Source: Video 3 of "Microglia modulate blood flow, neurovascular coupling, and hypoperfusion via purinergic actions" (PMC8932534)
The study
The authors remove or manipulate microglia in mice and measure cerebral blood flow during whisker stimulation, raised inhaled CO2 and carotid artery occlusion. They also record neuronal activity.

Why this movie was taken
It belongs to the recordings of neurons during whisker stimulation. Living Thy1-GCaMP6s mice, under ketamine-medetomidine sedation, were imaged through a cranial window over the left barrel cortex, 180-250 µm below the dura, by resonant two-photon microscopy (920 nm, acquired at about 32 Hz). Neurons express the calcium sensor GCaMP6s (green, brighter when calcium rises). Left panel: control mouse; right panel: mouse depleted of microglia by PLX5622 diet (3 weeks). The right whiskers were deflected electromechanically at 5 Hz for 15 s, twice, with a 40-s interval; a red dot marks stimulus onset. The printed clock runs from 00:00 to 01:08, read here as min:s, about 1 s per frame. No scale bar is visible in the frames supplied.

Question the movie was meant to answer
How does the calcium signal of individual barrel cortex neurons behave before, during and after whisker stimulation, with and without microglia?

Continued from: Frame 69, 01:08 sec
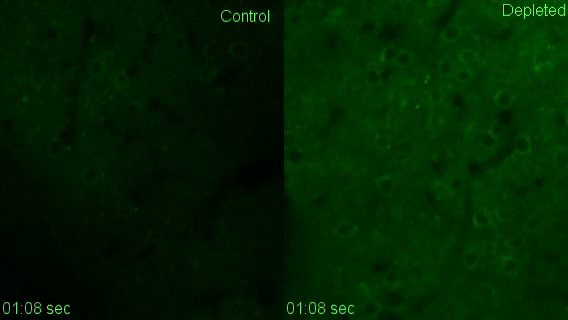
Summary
Whisker deflection normally reaches barrel cortex through the brainstem and thalamus. Spikes then open calcium channels, and GCaMP6s brightens in the firing neuron. At baseline (00:00-00:12), most somata in both cortices were faint rings with dark nuclei. From the first onset at 00:13, a sparse set of cells brightened, and the neuropil rose by up to about 23% in the control and 14% in the depleted cortex. Strong responders included two ring-shaped somata and a probable pyramidal cell in the control, and the vessel-side and gap-side somata in the depleted cortex. A few cells responded only briefly at onset; most held their signal until 00:22. From 00:23, sustained responders in both mice fell together and were at rest by 00:31. Firing had probably stopped, letting pumps, exchangers and stores remove calcium.

Two features of the movie affect this reading. Each displayed frame behaves like an average of about the last eight, so the slopes are not the cells' own rates. The onsets lie 36 counts apart, so each count probably lasts about 1.5 s, which would place the ends of stimulation near 00:23 and 00:59.

The second onset at 00:49 recruited many of the same cells. Most of the strongest peaked lower than before, began to fall between 00:57 and 00:59, and were near rest by 01:06-01:08.

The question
The movie answers the question partly. Before stimulation, neurons showed no obvious sustained activity with or without microglia (00:00-00:12); one control soma fired, probably spontaneously, between stimuli (00:37-00:38). During whisker deflection, selected neurons gained calcium while many neighbours changed little (00:13-00:22, 00:49-00:58). Afterwards, responders returned close to baseline (00:23-00:31, 00:59-01:08).

Neurons can therefore respond, recover and respond again without microglia. This agrees with electrical recordings in which depletion left whisker-evoked responses unchanged but raised baseline firing (PMC13022531). The movie cannot show that amplitude, timing or responder number are equal: it offers one field per condition, different baseline brightness, heavy averaging and some tissue movement. That needs unaveraged ΔF/F traces from many cells and mice.

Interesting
1. The second response is weaker in the strongest cells of both cortices. The vessel-side cell and the control's upper ring reach about two thirds of their first gain, the gap-side soma about half and the pyramidal soma four fifths, while a few somata or patches equal or exceed theirs. Lasting adaptation, a change in sedation or a shift of focus could explain it. Confidence is high for the change in this movie and low for the cause. Many repeats with varied intervals would test it.

2. Individual neurons keep their own time course. In both trials the control's upper ring starts later than the lower ring and outlasts it, and brief onset responders sit beside sustained ones in both cortices (00:17-00:22). Different synaptic drive, adaptation or inhibition could be responsible. Confidence is moderate, with only two trials. The unaveraged recording, followed by targeted patch recording, would test it.

3. Touching neurons respond very differently: the vessel-side cell more than doubles its brightness in the first trial, while its neighbour gains at most a fifth, part of which could be stray light or shared neuropil. They may receive different whisker inputs. Confidence is high for the contrast and low for the cause. Single-whisker mapping with neuropil-corrected traces would test it.

4. The tissue probably moves during stimulation. In the depleted cortex, bright puncta fade to nearly half their contrast by 00:19-00:27, recover by about 00:31 and fade again in the second trial; control puncta are less consistent. Vessel dilation or body movement could shift the focal plane. It cannot explain the large somatic gains, since quiet rings persist. Confidence is moderate for the shift and low for its cause. A calcium-insensitive reference dye and volumetric imaging would test it.

